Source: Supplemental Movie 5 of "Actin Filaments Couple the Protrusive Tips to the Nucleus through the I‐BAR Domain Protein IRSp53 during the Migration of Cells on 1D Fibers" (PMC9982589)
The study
The authors culture human cancer cells, mainly U251 glioblastoma, on suspended polystyrene nanofibers coated with fibronectin. They test what IRSp53, an I-BAR protein that links the plasma membrane to actin, does in cell spreading, force and migration by comparing wild-type (WT) cells with CRISPR/Cas9 IRSp53 knockout (KO) cells.

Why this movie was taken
It illustrates nanonet force microscopy, which estimates the force of a single cell from the deflection of the fibers it holds. Cells are attached to two parallel thin horizontal fibers, fused at each end to thicker vertical base fibers. Top panel: WT; bottom panel: IRSp53 KO. Phase images, no fluorescent marker. Scale bars 50 µm. Each panel has its own clock, running from 0000 to 55:00 (WT) and 56:17 (KO); its unit is not printed, probably min:s. The methods give 3 min intervals for force imaging. The fiber diameter (135 or 500 nm were used) and cell line are not stated for this movie; U251 is likely.

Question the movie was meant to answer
How do WT and IRSp53 KO cells behave on two parallel fibers, and do the fibers' positions change over time?

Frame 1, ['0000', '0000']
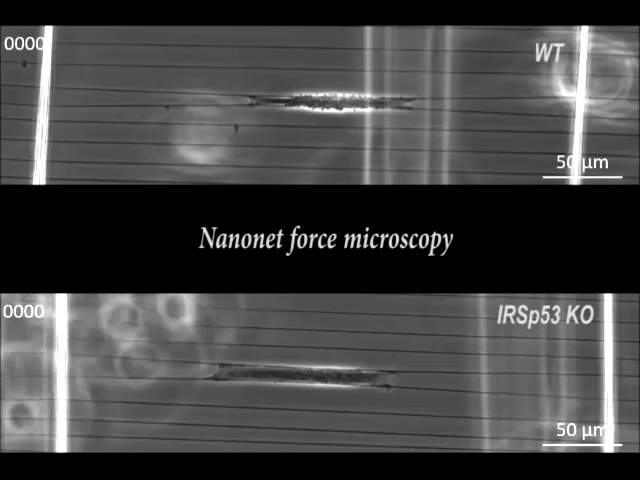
Each cell here is strung between two parallel fibronectin-coated fibers, and its own contractility loads them. On such fibers, integrin adhesions cluster mainly near the cell's ends once it has spread (PMC9443471), and actomyosin bundles between them pull the fibers together. Because the fibers are fused to stiff base fibers, they bend like elastic strings, and their inward bow reports force once fiber stiffness and tension are known. IRSp53 senses or generates membrane curvature through its I-BAR domain (PMC4634128) and recruits actin regulators through its SH3 domain (PMC3608619). The comparison therefore asks whether losing this membrane-actin link changes how a cell holds and pulls its fibers.

Both cells are already spread, elongated and contracting, so loading began before filming. The WT cell, about 105 µm long, draws its fibers from roughly 12 µm apart at the base fibers to 6 µm at its tips. The KO cell, about 120 µm long, draws its fibers from 14-15 µm to about 10 µm, so it can adhere, bridge and pull without IRSp53. Its bow is shallower, about 4.5-5 µm against 6 µm. That could mean a weaker pull, although one cell per genotype, wider initial spacing and unknown fiber tension leave this open. The WT margins are ragged, with small dark bumps set against the bright halo of a thick body, probably ruffles, blebs or fine protrusions. The KO flanks are smoother, with concave ends between the fibers.

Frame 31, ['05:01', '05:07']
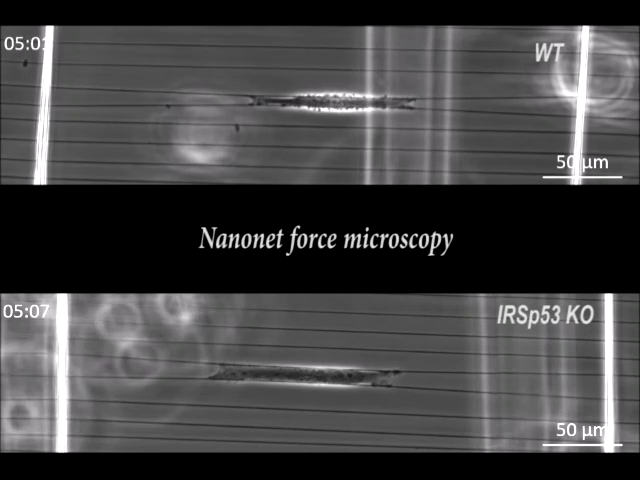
Both cells hold a nearly steady mechanical state, with contraction roughly balanced by the elastic fibers. The WT pair draws together by only 0.15-0.2 µm beside the cell, a small tightening on top of a bow of about 6 µm, while the cell's tips stay almost in place, which suggests that its end adhesions are bearing the load without slipping. Between them, the WT margin keeps remodeling: small dark bumps and fine spikes along the flanks are mostly replaced from one image to the next, within about a minute if the clock is min:s. They could be short-lived ruffles or blebs driven by cortical pressure; phase contrast alone cannot separate these.

The KO cell is slightly more active at its ends. It creeps outward by 2-3 µm, most clearly where its right tip advances along the upper fiber, while its long sides stay smooth. This probably reflects actin-driven protrusion with new integrin adhesions, so local extension continues without IRSp53. The KO fibers do not measurably respond, so this small extension gives no evidence of a change in force.

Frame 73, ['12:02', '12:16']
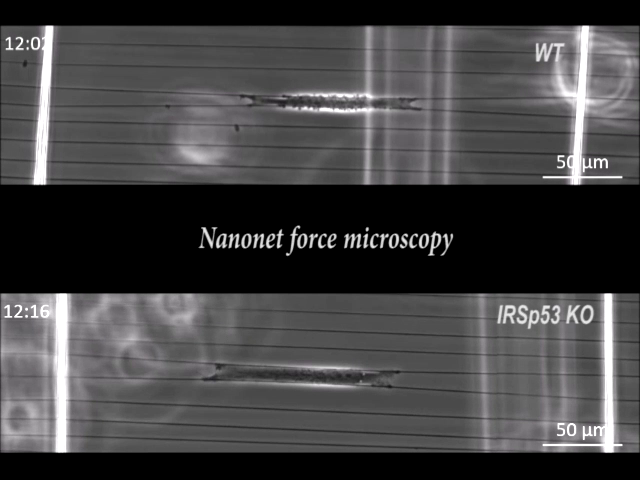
The WT cell is now lengthening in both directions, but on opposite fibers. At its left end the upper tip jumps outward by about 5 µm while the lower one stays put; at its right end the lower tip advances by about 5 µm and the upper one barely moves. This diagonal, two-ended spreading has no clear migration direction. Actin assembly at the tips, stabilized by new integrin adhesions on the fibronectin, probably drives it. The thick cell body also begins to spread into the thin neck behind the left tip. The fibers keep most of their inward bow but ease apart by 0.15-0.25 µm, so extension goes with slightly less pull, not more, and the flanks go on remodeling their bumps.

The KO cell reshapes its ends more than it lengthens. Its left end creeps about 3 µm along the lower fiber, where a dense tip forms, and then makes a distinct dark attachment on the upper one, leaving a concave edge between the two. Its right tips hold, with an inward-curved edge between them. Cortical tension probably draws in these unsupported edges while the adhesions resist. The KO fibers part by about 0.4 µm beside the remodeling left end and stay put beside the right one, which suggests that pull at the left eases while its adhesions are being rebuilt.

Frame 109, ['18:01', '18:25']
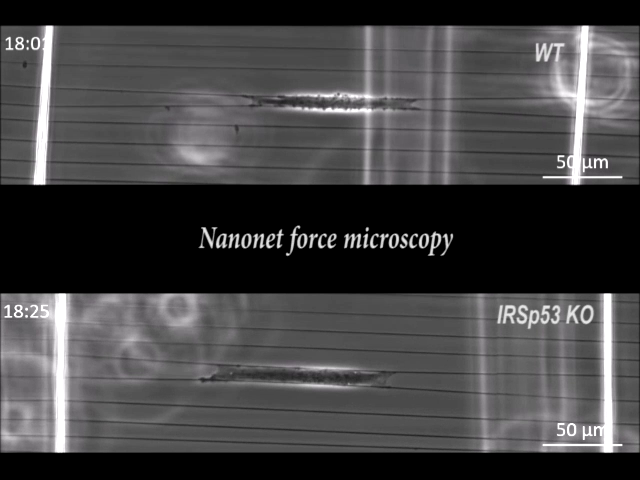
Both cells have largely stopped extending and are redistributing material within nearly fixed spans. The WT cell's two-ended lengthening has stalled: its tips hold within about 2 µm, and the fiber gaps stay constant to within 0.1 µm, so its adhesions resist a steady pull. Inside that span, its thick body spreads about 5 µm further into the thin neck toward the left tip, so cytoplasm follows the earlier tip advance. Its flanks continue to remodel, which shows that surface activity can continue without a change in fiber load.

The KO cell is becoming less symmetrical. At its left end, the dark attachment on the upper fiber fades, while the lower-fiber tip persists as a dense point and the edge between them slants. That upper attachment was therefore short-lived. The right end pales and its upper tip draws back by about 3 µm, probably as cytoplasm thins there and adhesions weaken. This could be an early bias toward the left, but the cell has not yet moved that way. The fibers fit it weakly: they close by about 0.2 µm beside the left end and part by about 0.15 µm beside the right.

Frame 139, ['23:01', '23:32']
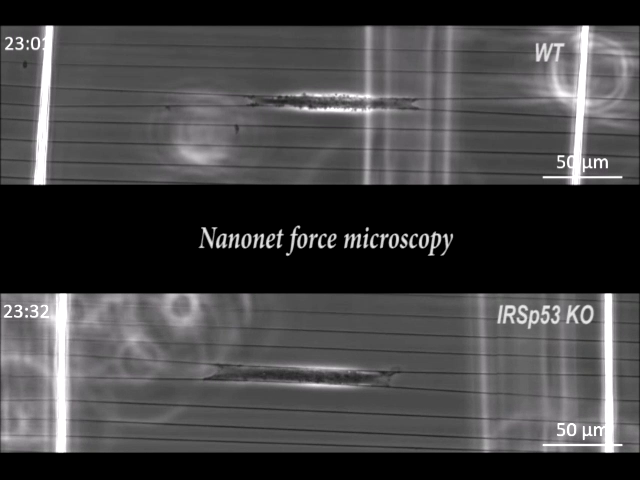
The KO cell restores a two-fiber grip at both ends and pulls its fibers closer, so its brief asymmetry looks like adhesion turnover rather than the start of migration. At its left end, the dense tip on the lower fiber thins and finally draws back by about 2 µm, while a dark corner reappears on the upper fiber around 20-21 min and then softens, with a concave edge between them. The cell probably redistributes actin and adhesions from one fiber to the other, with cortical tension pulling in the unsupported edge. Its right end regains dark contacts on both fibers and a distinct upper tip, which weakens the earlier suggestion of a leftward bias. From about 20 min the KO fibers draw together by about 0.3 µm beside both ends, a small rise in bow that suggests the renewed grips carry more pull, although a load point moved outward with the tip would add to it.

The WT cell keeps its span, its tips staying within 2-3 µm, while its flanks continue to form and lose bumps. Its fiber gaps do not change measurably, so its adhesions still hold a steady load.

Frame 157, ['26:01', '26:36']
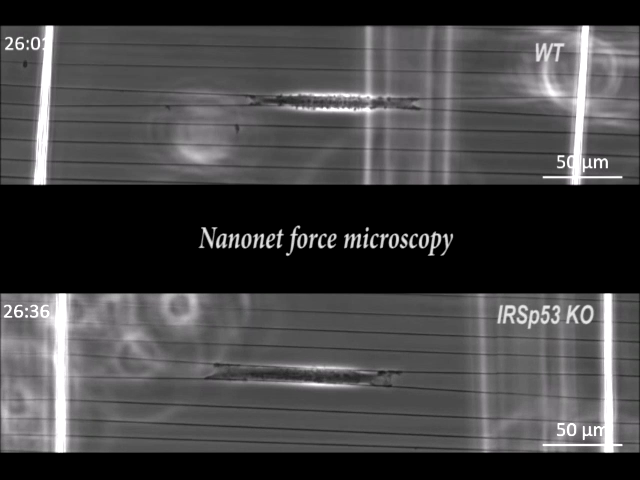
The KO cell concentrates its remodeling at its right end, where it re-forms a two-fiber grip on a thin sheet. The end first looks pale and frayed, with its clearest tip on the upper fiber. It then gains a dark edge down to the lower fiber, leaving a lighter, box-shaped zone between this edge and the dense cell body. The cell has probably pushed a thin, actin-rich lamella across the gap while most of its cytoplasm stays behind. Cytoplasm retracting from an end still held by adhesions would look similar. The upper tip advances by no more than about 3 µm, so this is local reshaping rather than migration. The left end keeps its slanted, concave edge. The KO fibers go on drawing together, by about another 0.2 µm beside each end, so the re-formed grip accompanies a slightly stronger net pull. Because the left end tightens too without extending, outward movement of the right tip alone does not explain it.

The WT cell holds its span and its right end stays forked, gripping both fibers, while its flank bumps keep turning over. Its fiber gaps change by no more than about 0.1 µm.

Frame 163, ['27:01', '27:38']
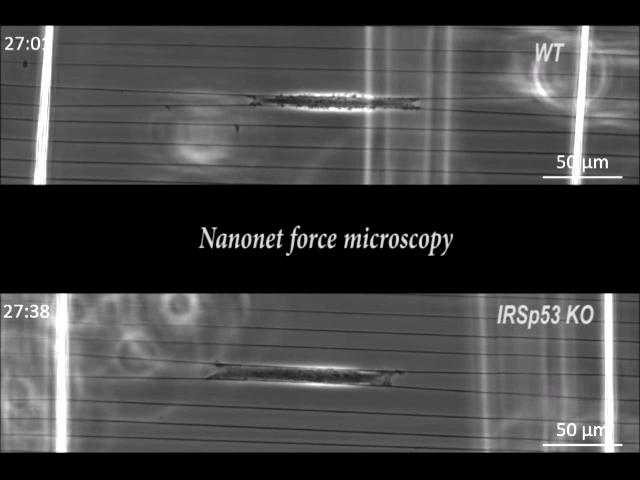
The KO cell consolidates its new grip at the right end. The pale, box-shaped zone is replaced by a darker, more continuous sheet that runs from the dense body out to a concave edge between the two fibers. The upper tip gains no more than about 2 µm, and the lower attachment holds. Cytoplasm has probably moved into the thin lamella, while cortical tension pulls its free edge into an arc between the two adhesions. This favors the earlier reading of a protruded sheet over a retracting end, although a change in sheet thickness could also darken it. The left end keeps its dark corner on the upper fiber and its slanted edge, so the cell is reinforcing one end without moving its whole body.

The WT cell keeps both forked ends in place while its flank bumps reshape. Both fiber pairs hold their spacing to within about 0.1 µm, so the KO cell keeps the closer fiber spacing it has just reached, and thickening of the sheet brings no further detectable rise in force.

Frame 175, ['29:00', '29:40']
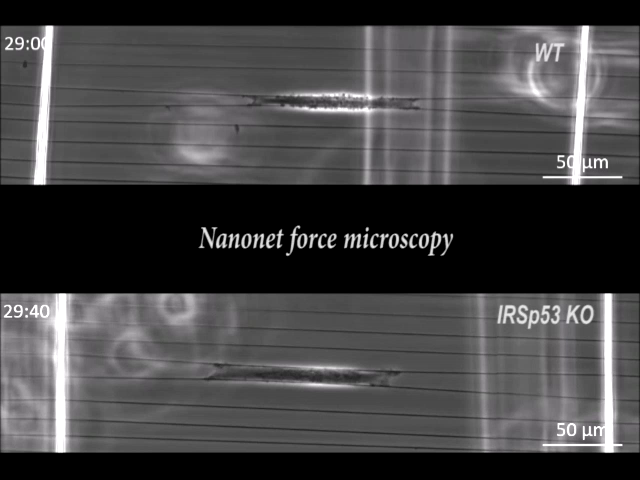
The KO cell re-forms the grips at its left end, first on the upper fiber and then on the lower. The upper corner condenses into a compact dark knot around 28 min and then loosens, while the lower tip, which had thinned to a faint wedge, darkens modestly by the last image; the edge between them remains slanted. The tips shift by no more than about 2 µm, so the cell has probably gathered actin and adhesion material at existing contacts rather than extending. Local thickening of cytoplasm would look much the same. At its right end, the upper tip also condenses at 28 min and holds to within about 2 µm, and the concave edge remains, so reinforcing one end has not required letting go of the other.

The WT cell keeps both forked ends in place while its flank bumps change shape from step to step. Both fiber pairs hold their spacing to within about 0.1 µm, so net load is steady in both cells.

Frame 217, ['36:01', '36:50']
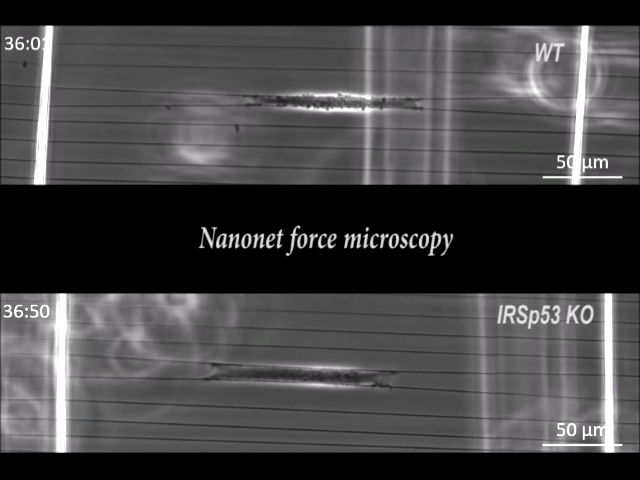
The KO cell shifts its right-end grip from the upper fiber toward the lower one. The long upper tip shortens by about 2-3 µm, and the end opens into a pale, box-like zone with a dark outer edge, as it did around 26 min. The dark material then gathers at the lower-fiber corner, and the end finishes pale and forked. Adhesions on the upper fiber have probably weakened while actin and adhesion material built up on the lower one. The return of the pale zone suggests that the earlier reinforcement was one phase of a cycle, not lasting consolidation. At the left end, the upper corner is densest around 32-33 min and then softens, while the lower tip draws back by about 3 µm and partly recovers. The KO fibers stay close until about 34 min, then part by about 0.2 µm beside the right end once the upper grip has faded, which suggests that this end loses some pull.

The WT cell advances only at its right end: the lower tip steps out by about 3-4 µm near 36 min and the upper one by about 2 µm, while the left tips stay within 1 µm. Its fibers close by about 0.2 µm beside the right end and not beside the left, as expected if the load there moves outward with the tips or increases slightly.

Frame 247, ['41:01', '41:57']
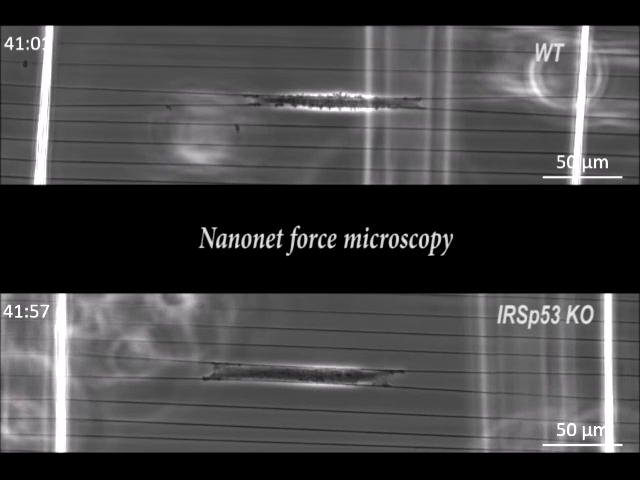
The KO cell reverses its right-end shift: it throws the upper-fiber tip back out by about 4-5 µm within the first step, then holds it there, while the lower corner stays shorter and thinner, leaving a slanted edge. This burst followed by a plateau suggests rapid actin-driven protrusion along the fiber, probably stabilized by new adhesions. The previous move to the lower fiber was therefore temporary. At the left end, the lower tip thickens again and stays dense with little advance, so the cell's most prominent grips now lie diagonally, one on each fiber. Repeated switching like this fits independent adhesion cycles at each corner better than whole-cell migration. Meanwhile the KO fibers ease apart by about 0.3 µm beside the right end and 0.1-0.2 µm beside the left. A load carried outward by the new tip would do the opposite, so the cell is probably pulling slightly less while it holds each end mainly by one fiber.

The WT cell stops its slight extension and holds both tips within about 2 µm while its flank bumps keep turning over, though phase contrast still cannot tell ruffles from blebs. Its right-end fibers are at their closest around 37-39 min and then barely change, so its load is steady to within about 0.1 µm of fiber movement.

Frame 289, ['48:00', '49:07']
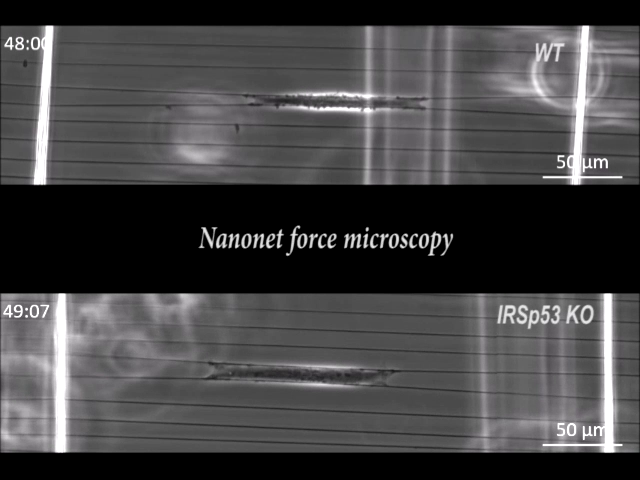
The KO cell gives up its diagonal grip, so that arrangement was another passing phase of corner-by-corner adhesion turnover. At its left end, the dense lower-fiber tip thins, while the upper corner becomes a compact dark contact by 47-49 min and the edge between them stays concave. The left grip has therefore moved toward the upper fiber. At its right end, the dark material first shifts from the upper fiber to the lower one, then this end becomes pale and concave, with one dark point left on the upper fiber and its upper tip about 3-4 µm shorter than before. Adhesions and actin at the lost tips have probably disassembled while cortical tension draws in the free edges. Local thinning of cytoplasm could look similar.

The WT cell gradually lengthens by about 3 µm at its forked right end while its left end stays nearly fixed, a small one-sided advance rather than migration. Its flank bumps keep turning over. Both fiber pairs hold their spacing to within about 0.15 µm, so neither extension nor this exchange of grips brings a clear change in net load.

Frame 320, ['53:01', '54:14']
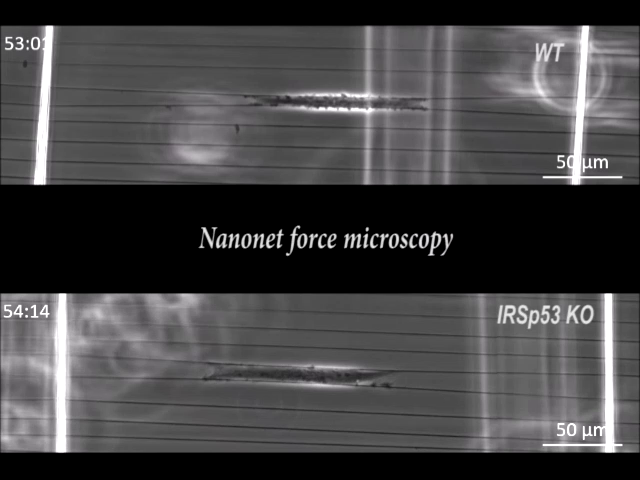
The KO cell loses its lower-right grip and then builds a new one, and its fibers relax in between. The lower corner first pulls back by about 8 µm, leaving a dark knot close to the cell body and a long slanted edge up to the thin upper attachment. Around 52 min a separate dark contact appears farther out on the lower fiber, and by the end of the interval it is the dense tip, with the knot still behind it. A new adhesion formed ahead of the old one, probably after a thin protrusion along the fiber, fits this better than a tip sliding forward. As the corner is lost the KO fibers part by about 0.2 µm within one step beside this end and stay apart, which fits a loss of pull on the lower fiber. At the left end the upper corner pales, leaving the lower contact the more prominent one, so both ends now favor the same fiber. A small dark bump appears and persists on the upper flank, so the KO sides are no longer uniformly smooth.

The WT cell holds its span to within about 2 µm while its flank bumps turn over. Its fibers move by no more than about 0.1 µm, so its net load stays steady.

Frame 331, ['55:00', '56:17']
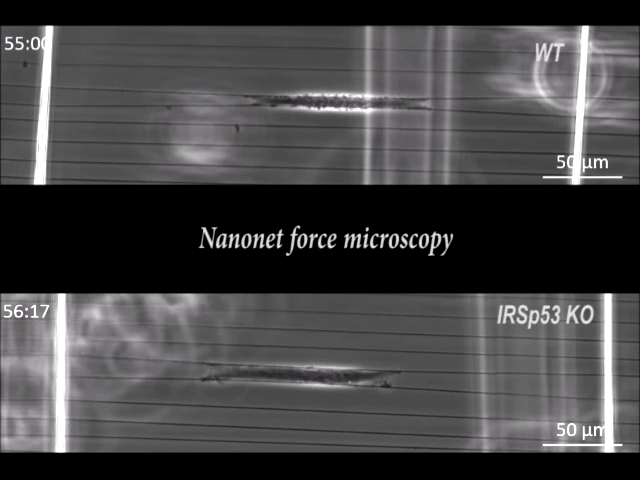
The KO cell keeps its dominant grips on the lower fiber at both ends while renewing a thin hold on the upper one. At its left end, the lower contact thickens with an advance of no more than about 2 µm, and the edge above it becomes paler. At its right end, the dense lower tip stays within about 2 µm, while a slender upper tip reappears in the first step, reaching roughly 2-3 µm farther. Adhesion and actin material has probably gathered at the lower contacts, with limited actin-driven extension along the upper fiber. As both fibers are gripped again, the KO pair draws back together by about 0.15 µm beside each end, close to the limit of detection.

The WT cell extends its lower right tip by about 3 µm along the fiber, while its other tips stay nearly fixed and its fibers move by less than 0.1 µm.

Through the end of the movie, both cells therefore remodel while keeping most of their load. The WT pair's deeper inward bow fits greater pull, but without matched fiber spacing and known stiffness, one cell per genotype cannot establish a force difference.

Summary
Each cell bridges two fibronectin-coated fibers. Adhesions near its ends probably transmit actomyosin pull, and the elastic fibers resist by bending. Both cells are already spread and pulling at 0000. The WT cell draws its fibers from about 12 to 6 µm apart, the KO cell from 14-15 to about 10 µm, so both pairs bow inward and the KO bow is shallower.

Both balances largely hold for about 55 clock units, probably minutes. The WT cell lengthens by about 12 min on opposite fibers at its two ends, spreads its body into its left neck by about 20 min, and later advances mainly at its forked right end. It finishes roughly 12 µm longer, while its flanks continually form and lose bumps.

The KO cell keeps smoother sides but repeatedly remakes its corner grips. It re-forms a two-fiber grip at its right end around 20-27 min, throws out an upper-fiber tip at about 38 min, loses its lower-right corner around 50 min, and favors the lower fiber at 54-56 min. Neither cell migrates clearly.

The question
The movie answers partly. Both genotypes attach to, elongate along, hold and pull two fibers, so IRSp53 is not required for bridging or contraction. The WT cell has ragged flanks and comparatively stable forked ends; the KO cell has smoother flanks and shifting corner grips.

The fibers do move, but by less than 1 µm, too little to see by eye. Neighboring fibers without a cell keep their spacing to about 0.05 µm. Beside the KO right end, the gap shrinks from about 10.9 µm near 20 min to 10.4-10.5 µm at 26-34 min, then opens to about 11.25 µm by 52 min, close to a fifth of the local bow; the KO left end tightens at 20-26 min too but ends near its starting value. The WT right gap shrinks from 7.8 to 7.35 µm by 37-39 min and partly recovers; the WT left end changes by about 0.3 µm, mostly in the first 12 min. In related nanonet work, 2 µm of deflection was the threshold for scoring force by a protrusion (PMC7374753), so these are minor fluctuations around a steady load. The deeper WT bow, present throughout, fits greater pull, but there is one cell per genotype, no unloaded reference, and fiber spacing, diameter and tension are not matched or known. The movie therefore does not establish a force difference.

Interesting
1. The KO cell's corners strengthen and fade separately: the darkness of the four corners is almost uncorrelated over time. Loss of IRSp53 could destabilize adhesions, or this cell may simply be more active. Some dark, flared tips may be membrane coiling around the fiber, which a companion movie of this study shows in both genotypes, rather than adhesions. The switching is clear; its link to genotype is uncertain. Imaging paxillin and F-actin in many WT, KO and rescued cells would test it.

2. Fiber spacing follows some of the KO remodeling. The gap closes as a two-fiber grip re-forms at 20-26 min and opens when a corner is lost near 50 min, yet most corner changes leave it within 0.1-0.15 µm. Pull may be shared among adhesions, so that only some losses matter. I am fairly sure of the movements and less sure of their cause, because a shifted attachment point also changes the gap. Labeled adhesions with force fitting, plus laser cutting of one corner, could test load sharing.

3. The WT flanks stay bumpy, with a largely new set of bumps in each image about a minute apart, while the KO flanks are mostly smooth, with one small persistent bump after about 51 min. IRSp53 may support lateral ruffling, or cortical tension may differ. The contrast is clear for this pair; its cause is not. Imaging membrane and actin every few seconds would separate ruffles from blebs, and re-expressing wild-type or I-BAR-mutant IRSp53 would test the cause.

